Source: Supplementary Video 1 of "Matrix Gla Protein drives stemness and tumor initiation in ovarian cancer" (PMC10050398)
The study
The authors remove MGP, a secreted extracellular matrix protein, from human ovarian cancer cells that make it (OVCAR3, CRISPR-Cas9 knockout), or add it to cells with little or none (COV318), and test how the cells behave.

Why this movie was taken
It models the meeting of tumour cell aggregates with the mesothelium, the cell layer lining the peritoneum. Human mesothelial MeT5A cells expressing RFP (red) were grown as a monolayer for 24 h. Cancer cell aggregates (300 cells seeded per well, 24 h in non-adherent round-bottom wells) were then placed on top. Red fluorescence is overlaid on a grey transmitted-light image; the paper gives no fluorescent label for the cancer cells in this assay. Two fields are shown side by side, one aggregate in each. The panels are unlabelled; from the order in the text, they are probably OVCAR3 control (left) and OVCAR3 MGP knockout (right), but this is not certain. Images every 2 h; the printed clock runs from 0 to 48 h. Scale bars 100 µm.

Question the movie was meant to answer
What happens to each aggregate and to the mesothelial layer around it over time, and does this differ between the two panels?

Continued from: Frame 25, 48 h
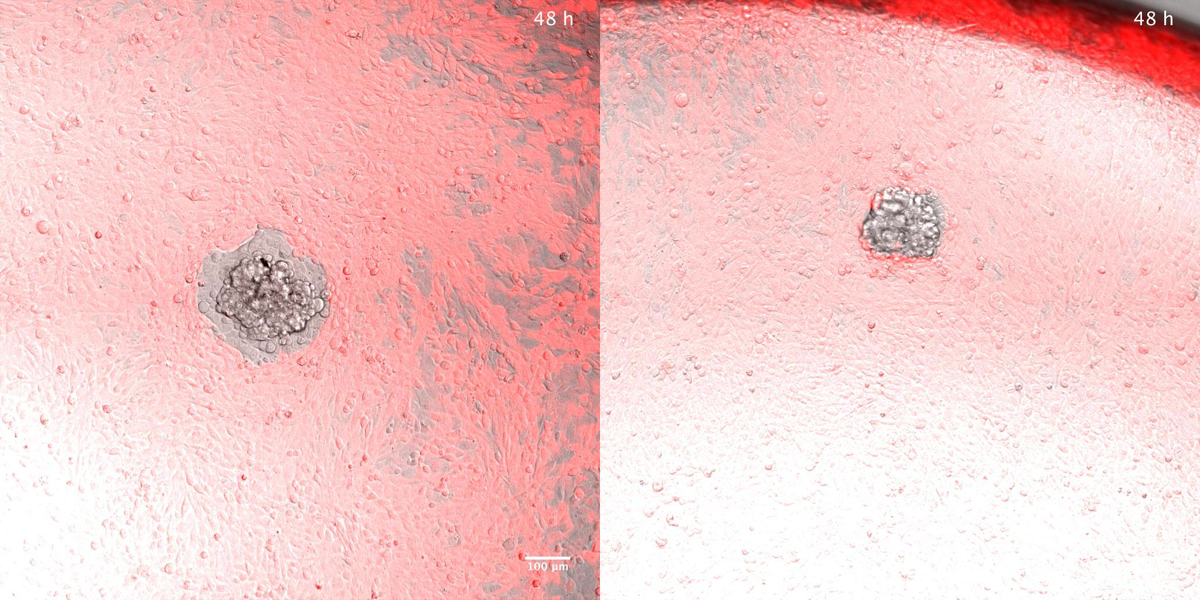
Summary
Floating ovarian tumour aggregates colonise the peritoneum when adhesion and traction at their base let cancer cells displace mesothelium and move outward. Here clearance began out of sight. At 0 h MeT5A signal ran beneath both balls. An RFP-free opening appeared under the left one by 2 h and under the right by about 6 h, while both still looked rounded from above. By 12 h these covered about 22,000 and 9,000 µm². A thin mesothelial strand crossed the left opening until it broke up at about 24 h.

Cancer cells then followed. The left aggregate put out a low, RFP-free lobe from about 12-14 h, a partial skirt by 24 h, and by 36 h a nearly surrounding sheet of flat, connected cells beneath a persistent core. Its cleared area grew steadily by about 1,100 µm² per hour, then at about half that rate after 42 h, reaching about 60,000 µm². The mesothelial boundary retreated with the front and no bare gap opened.

The right aggregate cleared at about half that rate until 30 h, and stopped near 20,000 µm². It changed from about 140 by 160 to 180 by 155 µm, with only a one-sided fringe, first seen at 18-20 h, while its surface coarsened.

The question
The movie answers much of it. Both aggregates open the mesothelium beneath them; only the left spreads well beyond its own footprint, clearing about 2.5 times its starting area against about 1.1 times for the right. Frames at 0, 2, 6 and 12 h show the hidden opening; 24, 36 and 48 h show the divergence. Displacement is the best reading: MeT5A signal seen through the intact balls at 0 h means overlying cancer cells should not mask it, and RFP is brightest near the edge of the opening. The companion movie shows the same RFP-free opening forming beneath green-labelled aggregates. If the right panel is the MGP knockout, the result fits MGP promoting spreading and clearance. In other work MGP binds fibronectin and enhances cell attachment and spreading on it (PMC4158265), a plausible link not tested here. The panels are unlabelled, however, with one aggregate each; the left started larger, and the right lies near the well edge. The movie alone cannot establish MGP's role or mechanism.

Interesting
1. Clearance came before visible spreading: the floor under the left ball was opening at 2 h, some 10-12 h before its first clear lobe. The early quiet phase was therefore probably active underneath. The order is clear; the cause is a guess. Imaging basal integrin adhesions and actomyosin, with integrin or myosin inhibitors, would test it.

2. The left cleared area grew almost linearly while the core stayed about constant, as reported for other ovarian cancer spheroids (PMC8337086), and the front moved as a cohesive sheet with MeT5A cells in contact. Cancer cells may push neighbours aside collectively rather than kill them. I am confident of the cohesive front, less of the mechanism. Labelled cancer cells, confocal sections, traction-force imaging and a death reporter would separate pushing from killing.

3. The right aggregate stalled near its own footprint with RFP-positive material along its left and lower rim, and advanced only where that rim was absent; on the left, the sheet lagged where the mesothelial strand had been anchored. Attached mesothelial cells might restrain spreading, or the rim may simply mark where cancer cells pull weakly. The coincidence is moderately clear, its cause uncertain. Mesothelial membrane labels and laser cutting of attached cells would test it.

